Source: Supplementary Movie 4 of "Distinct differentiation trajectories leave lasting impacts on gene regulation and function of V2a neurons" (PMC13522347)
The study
The authors differentiate human pluripotent stem cells into V2a interneurons (excitatory neurons of the hindbrain and spinal cord) through two progenitor routes, neurectoderm progenitors (NEP) or neuromesodermal progenitors (NMP), and compare the resulting cells and cultures.

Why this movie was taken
It is part of the recordings of spontaneous activity in maturing cultures. Cells were replated at day 19 of differentiation at uniform density; this is an NMP-derived culture at day 43 (label "d43 NMP"). The culture is mixed: V2a neurons plus motor neurons and other interneurons. Cells are loaded with the calcium dye Fluo4-AM (brighter when calcium rises), shown in a dark purple to yellow colour scale, presumably intensity. Single panel, 10x magnification, 2 frames per second, printed clock 0.0 to 60.0 s. No stimulus is described. The cell line for this well and a scale bar are not given.

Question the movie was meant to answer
What spontaneous calcium activity does this culture show over one minute, and how is it distributed in space and time across the field?

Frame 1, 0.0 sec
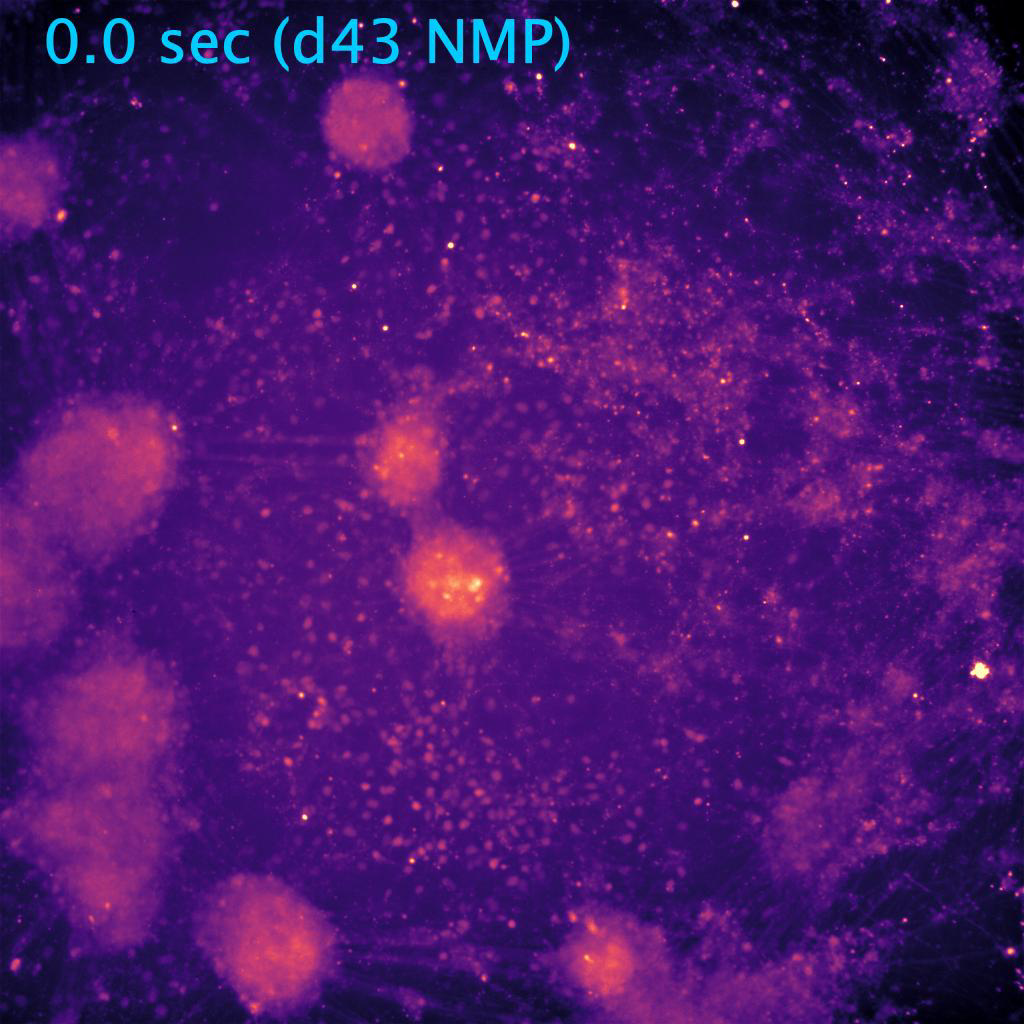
By day 43 these NMP-derived neurons, V2a cells mixed with motor neurons and other interneurons, have sorted themselves into two arrangements: dense rounded clusters of cell bodies, and a thin lawn of single somata between them. Straight bundles, probably fasciculated axons, run between neighbouring clusters, most clearly from the large cluster at the left edge to the central pair, so the clusters are probably wired together as well as to the lawn. The cells were replated evenly, so the clustering presumably arose afterwards, as somata adhered and neurites bundled under tension.

When a neuron fires, voltage-gated channels admit calcium, as do some glutamate receptors during excitatory input; Fluo4 brightens within a fraction of a second and fades over about a second or more as pumps and exchangers clear the calcium. V2a neurons are glutamatergic, so recurrent excitation could spread firing across the culture. With no stimulus described, the recording asks whether cells fire alone, in local groups or together.

At 0 s the somata show moderate, uneven Fluo4 signal and the central clusters are brightest. One frame cannot separate firing from resting calcium, dye loading or stacked cells adding their light, so this is the baseline; the few saturated specks may be dying cells.

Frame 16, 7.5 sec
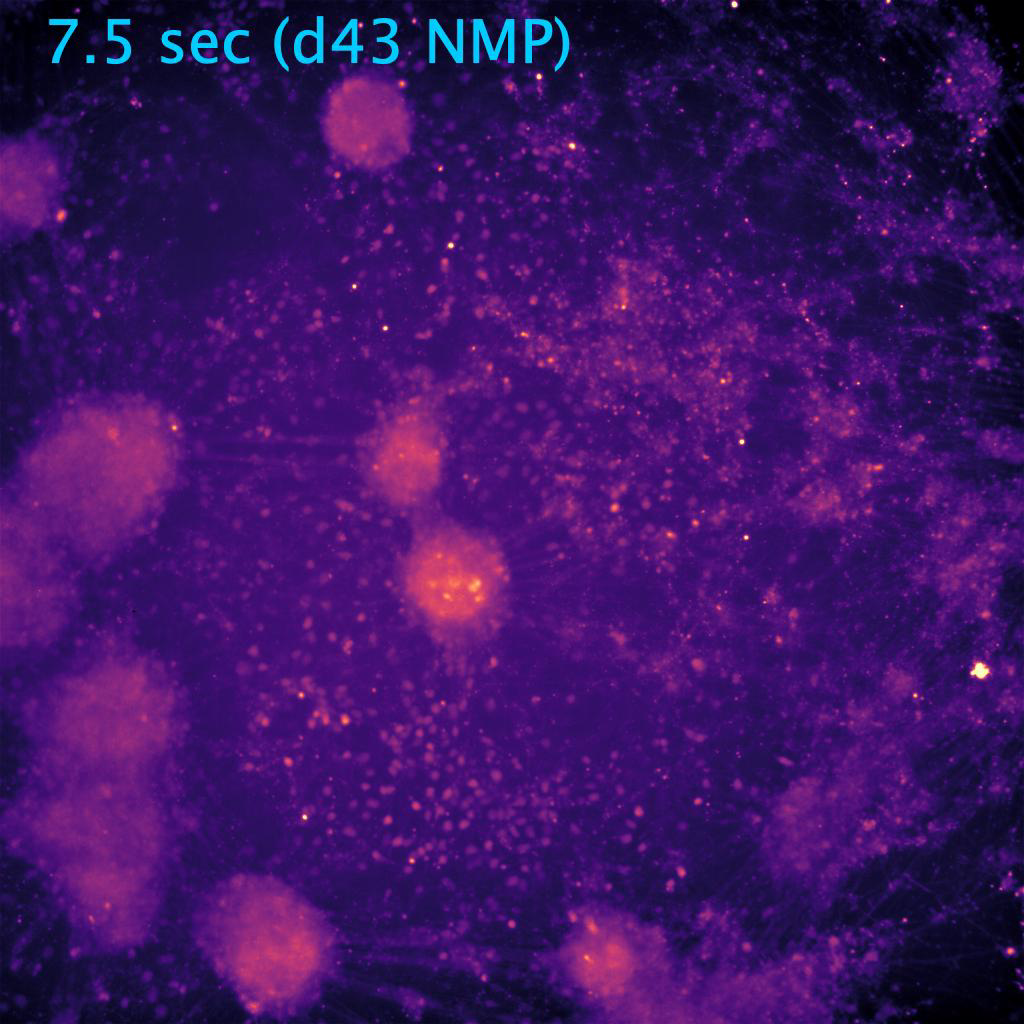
The culture fires as a network: calcium jumps in every distinct cluster between 1.0 and 2.5 s, including clusters at opposite edges of the field. Recruitment has a coarse order. By 1.5 s the central pair, the top and two bottom clusters, and a few lawn somata right of the central pair are already rising, while the left and lower-left clusters hardly change until 2.0 s. Excitation probably reaches the left side later or builds more slowly there; half-second sampling cannot name a leader among the rest. The bundles joining the left cluster to the central pair brighten too, consistent with axons carrying spikes. Recurrent glutamatergic excitation could ignite such a burst: purified mouse hindbrain V2a neurons develop culture-wide synchronous bursts, and in coculture with motor neurons the bursts need AMPA receptors (PMC6811747). A slow glial wave would be unlikely to recruit the whole field this quickly.

Recruitment is uneven. The central clusters saturate, the left ones light mainly as rims around dimmer cores (less active cells, or poor dye entry or focus), and most lawn somata respond weakly or not at all. A few lawn somata above and below the central pair brighten only as the clusters fade, and stay bright to about 6 to 7 s, so they fire late or release calcium slowly.

By 4.0 s most of the calcium has been cleared, and no second burst appears by 7.5 s. Clusters now sit below their 0 s level. Several were already falling in the first second, faster than the slow fade of the whole field, so that "baseline" was probably the tail of earlier activity.

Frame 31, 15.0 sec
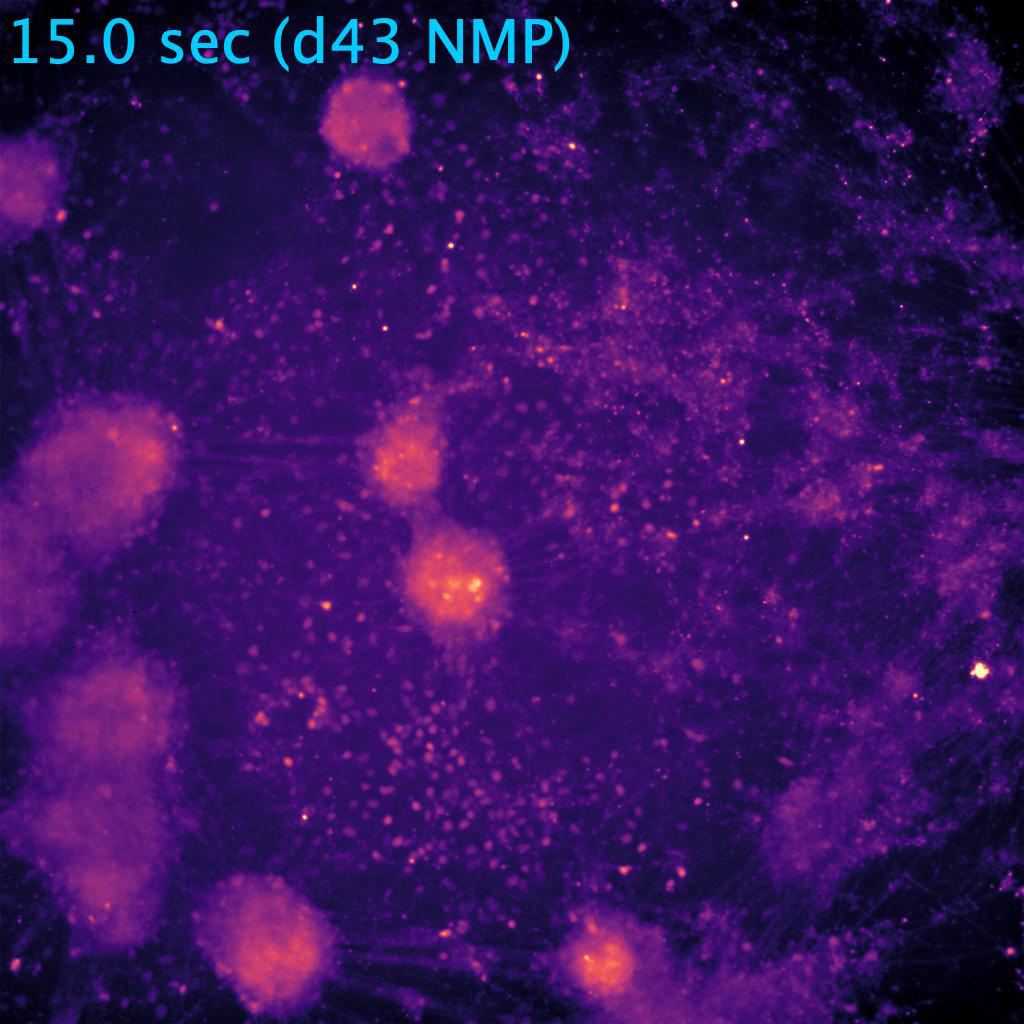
The network fires again, but only weakly. The clusters stay near their resting level until about 12 s, then rise together: the bottom-right and upper central clusters lead from about 12.5 s, and by 14.0 s the central pair, the top cluster, the two bottom ones and the inner edge of the left one have all brightened. Most peak at 14.0 to 14.5 s and are already fading at 15.0 s. A shared rise in separated clusters again suggests synaptic coupling. The roughly ten-second pause probably reflects recovery from the first burst, as transmitter vesicles refill and calcium-activated potassium currents decay, but two bursts do not establish a rhythm.

The rise reaches only about a tenth to a third of the first burst's, and the lower-left clusters respond only faintly, so perhaps fewer neurons had recovered enough to join.

Single cells follow their own timing. A soma at the lower right edge of the lower central cluster is bright from about 9 to 11 s while the network is quiet, and another at the left edge of the upper central cluster from 11.0 to 13.5 s. One lawn soma below the upper central cluster brightens around 12.5 s, before most of the rise, and another left of the lower central cluster is bright at 15.0 s, as the clusters fade. The lawn's diffuse signal also declines slowly, from bleaching or gradual calcium clearance.

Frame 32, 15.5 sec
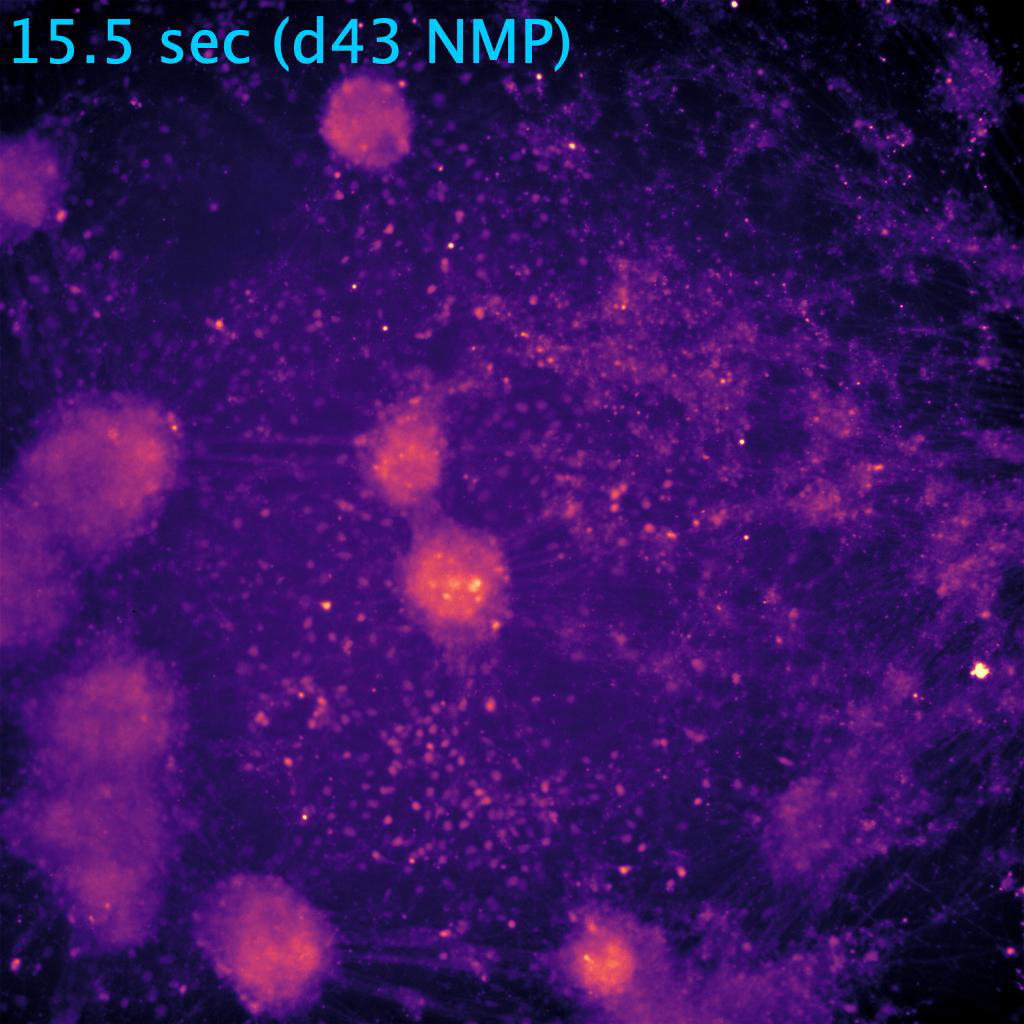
Scattered lawn neurons are now raising their calcium, just after the second burst passed its peak in the clusters. Within half a second, a few somata in the small group to the right of the central pair brighten, as do single cells at the lower right edge of the lower central cluster and just below it. Most of their neighbours do not change, so this looks like sparse firing by individual cells rather than a spreading wave. They may be late followers, driven by weak or slowly summing input from the burst, or they may be firing on their own; one half-second step cannot separate these.

The denser lawn near the right edge also gains a little diffuse signal, perhaps from calcium in fine neurites, but the rise is slight. The clusters themselves are flat or still falling slightly, so their own firing is not yet picking up.

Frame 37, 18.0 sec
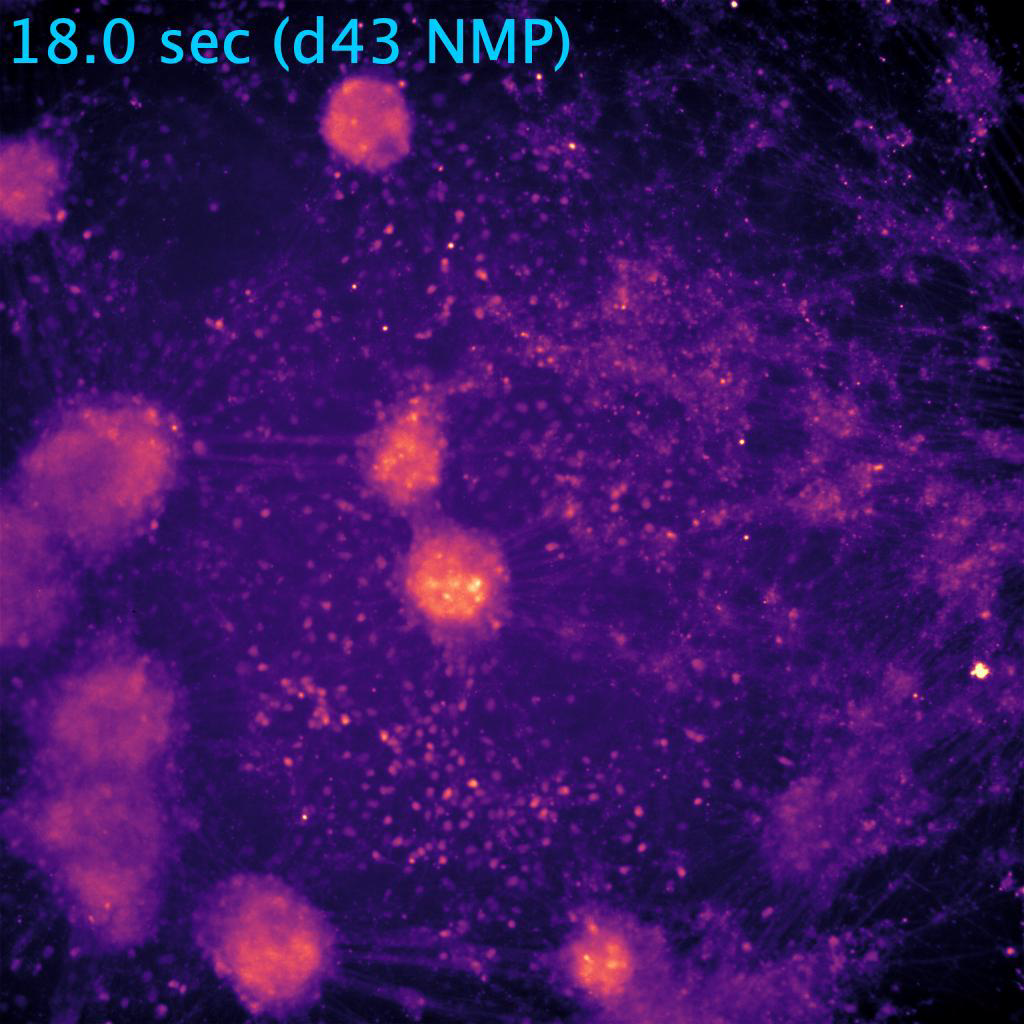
The network fires a third, field-wide burst, and this time its recruitment order shows. At 16.0 s calcium is already climbing clearly in the central pair, the top cluster and the two bottom ones, and somata in the lawn right of the central pair are near their full brightness, while the left and lower-left clusters have risen only slightly. By 16.5 s every distinct cluster has risen steeply, including the lower-left ones that barely joined the second burst. The cells I called possible late followers at 15.5 s now look like early participants. They may have helped ignite the burst, or simply shared its early input; half-second sampling cannot show which. The left side also trailed slightly in the first burst, so the order may be built into the wiring.

The bundles between the left and central clusters brighten with the burst, and the left cluster again lights as a rim. Calcium stays high at 17.0 s and by 18.0 s is back near its pre-burst level, though still well above rest. Some lawn somata below the central pair remain brighter than before.

With only about two to three seconds since the second burst, slow recovery cannot be a fixed limit on firing. The weaker second burst perhaps left many neurons and synapses ready to fire.

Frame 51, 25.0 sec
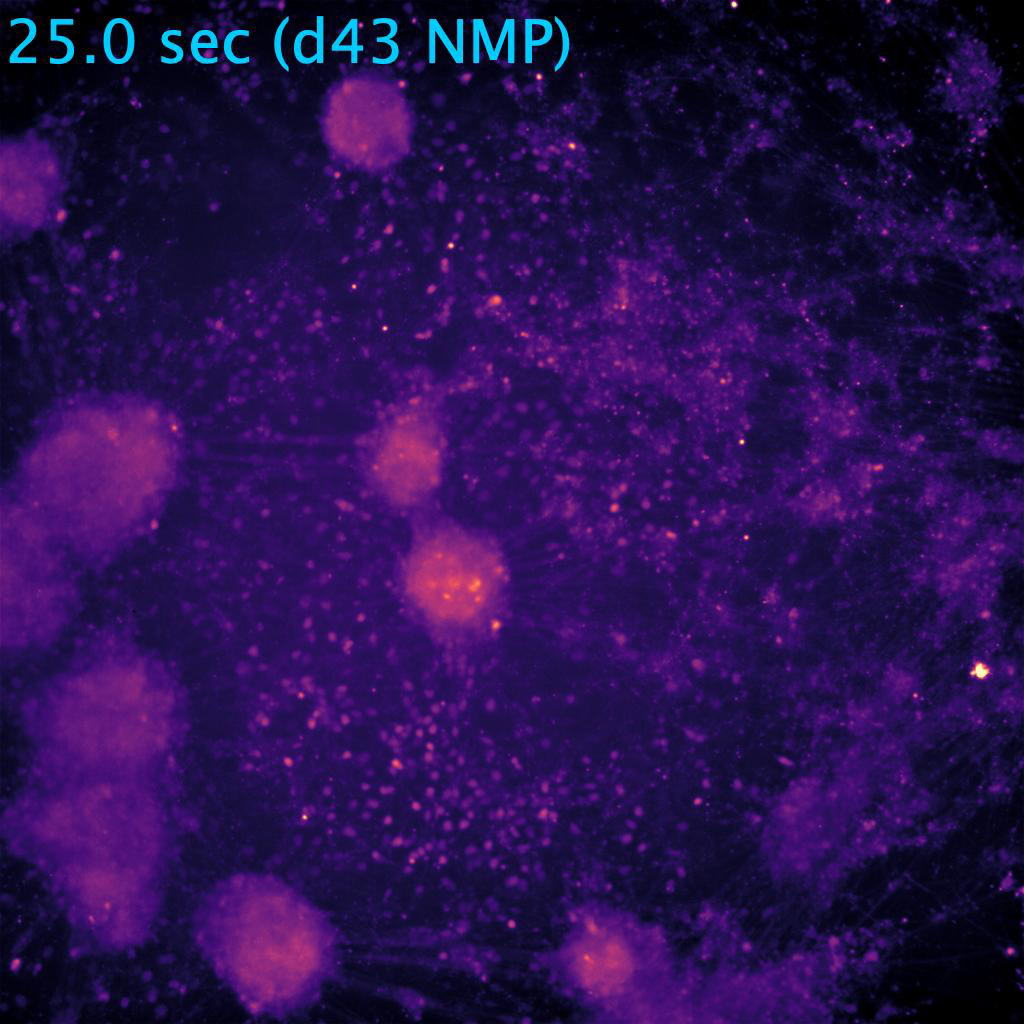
The network has gone quiet after its third burst, and its neurons are returning to resting calcium. Clearance has a fast and a slow phase: Fluo4 drops steeply in every cluster between 18.0 and 19.0 s, then drifts down to a near plateau by about 21.5 s. The slow tail probably combines pumping, gradual release of calcium taken up by mitochondria, and fading residual firing. Most lawn somata below the central pair also dim, but a few lawn cells are delayed responders: one above the central pair climbs only after the clusters have peaked and stays bright from 18.0 to about 21.5 s, as it did after the first burst.

No new field-wide burst appears by 25.0 s. Silence of at least seven seconds after a strong burst, against two to three after the weaker second, fits recovery that scales with burst size.

Single cells still act alone: by 25.0 s, one soma at the lower right edge of the lower central cluster and another in the lawn above the central pair are bright while the clusters stay near rest. The first lies where a cell lit before the third burst, but activity there has not yet ignited another.

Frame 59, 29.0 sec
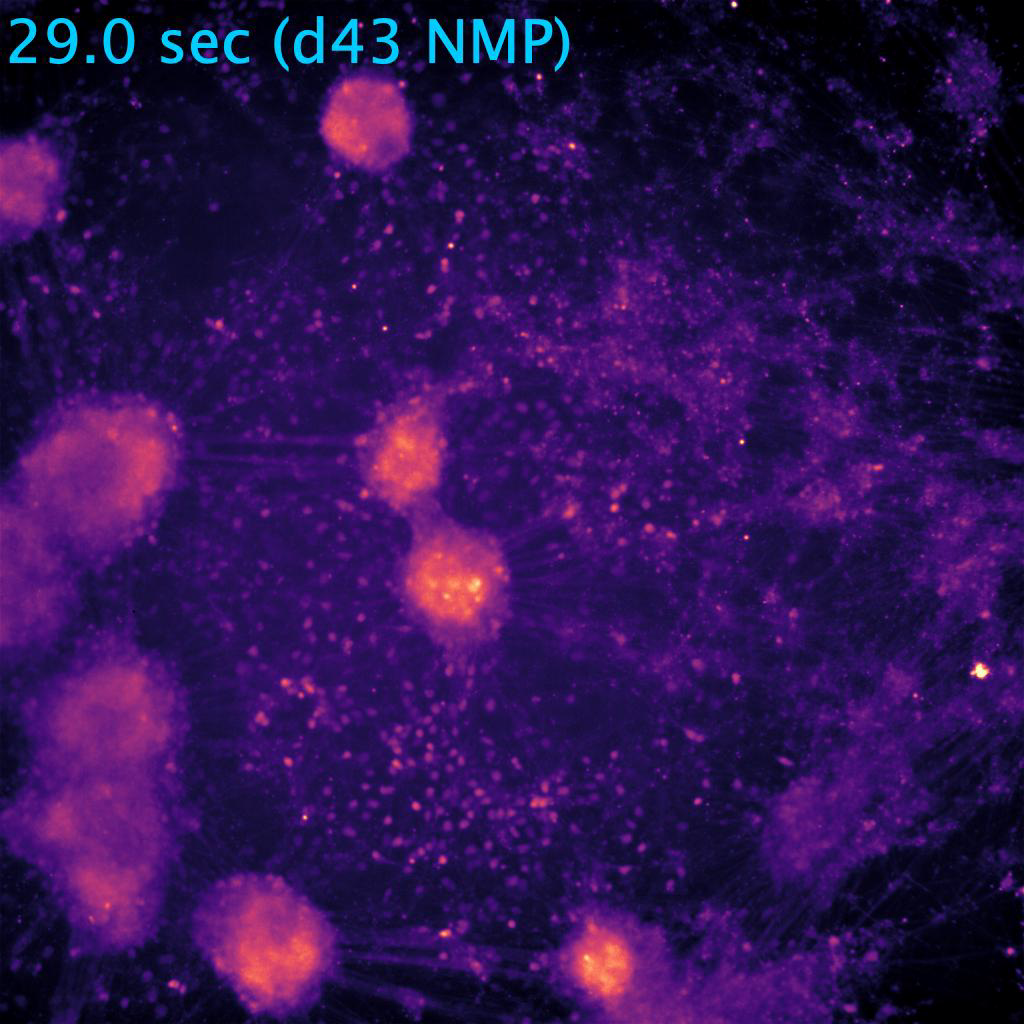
The network is firing a fourth burst, about eleven seconds after the third began, much like the pause after the strong first burst. This fits recovery scaling with burst size, though two long pauses are thin evidence. Ignition is slower this time. Calcium rises only slightly in the central pair and the right-hand bottom cluster by 27.5 s, climbs clearly there and in the top cluster by 28.5 s, and is still rising in most clusters at 29.0 s, both bottom ones included. Such a ramp probably reflects gradual recruitment, with excitation building through recurrent synapses while many cells are only partly recovered.

The left cluster again lights mainly along its inner edge, the lower-left ones rise modestly, and the bundles between the bottom clusters brighten.

Most lawn neurons stay out, but the responsive ones right of the central pair rise gradually with the ramp, one of them from about 26.5 s, as early as any cluster. The soma above the central pair is brightest near 26.5 s, a neighbour lights by 27.0 s, and both fade as the clusters rise. The cell beside the lower central cluster fades too. Their early activity makes them possible contributors, but the delay argues against a direct trigger.

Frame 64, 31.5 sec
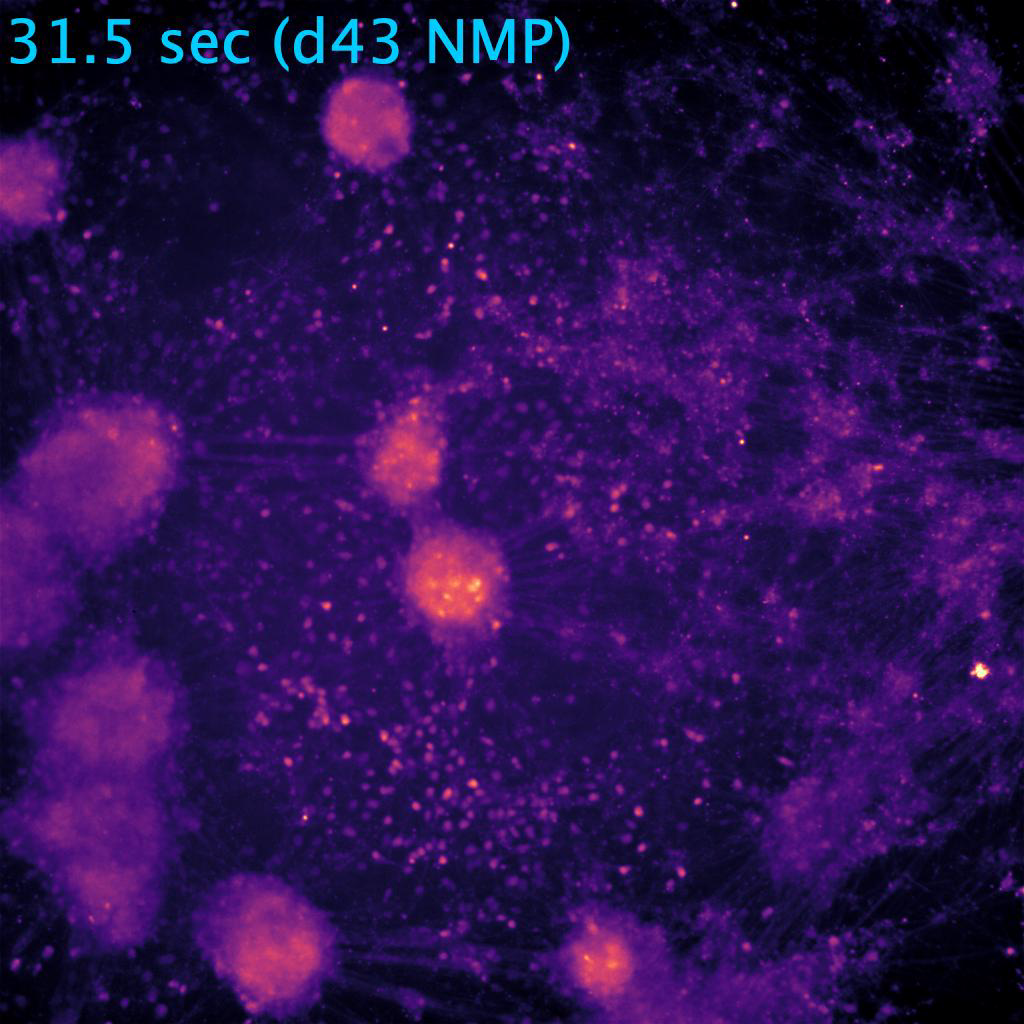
The slow ramp tips into a full network burst: calcium climbs steeply in every distinct cluster by 29.5 s and peaks around 30.0 s, with the lower-left clusters now clearly recruited. After so long a build-up the clusters jump almost together, without the left-side lag of the first and third bursts. A gradual build-up followed by a sudden jump fits recurrent excitation, in which enough cells must fire before they drive the rest together. My 29.0 s note caught only the foot of this burst, so its "slow ignition" describes the build-up alone.

Some lawn neurons take a full part. Somata to the right of the central pair surge by 29.5 s, along with a process running toward them from the lower central cluster, probably an axon bundle linking the two groups. The same cells were active early in the third burst, so they may be well-connected members.

Calcium falls from 30.5 s, passing its 29.0 s level at about 31.0 s and dropping below it by 31.5 s. A few lawn somata, some below the central pair and one above it, rise only from 30.5 to 31.5 s and remain bright. The one above did the same after the first and third bursts, so late firing or slow calcium release is a regular feature of these cells.

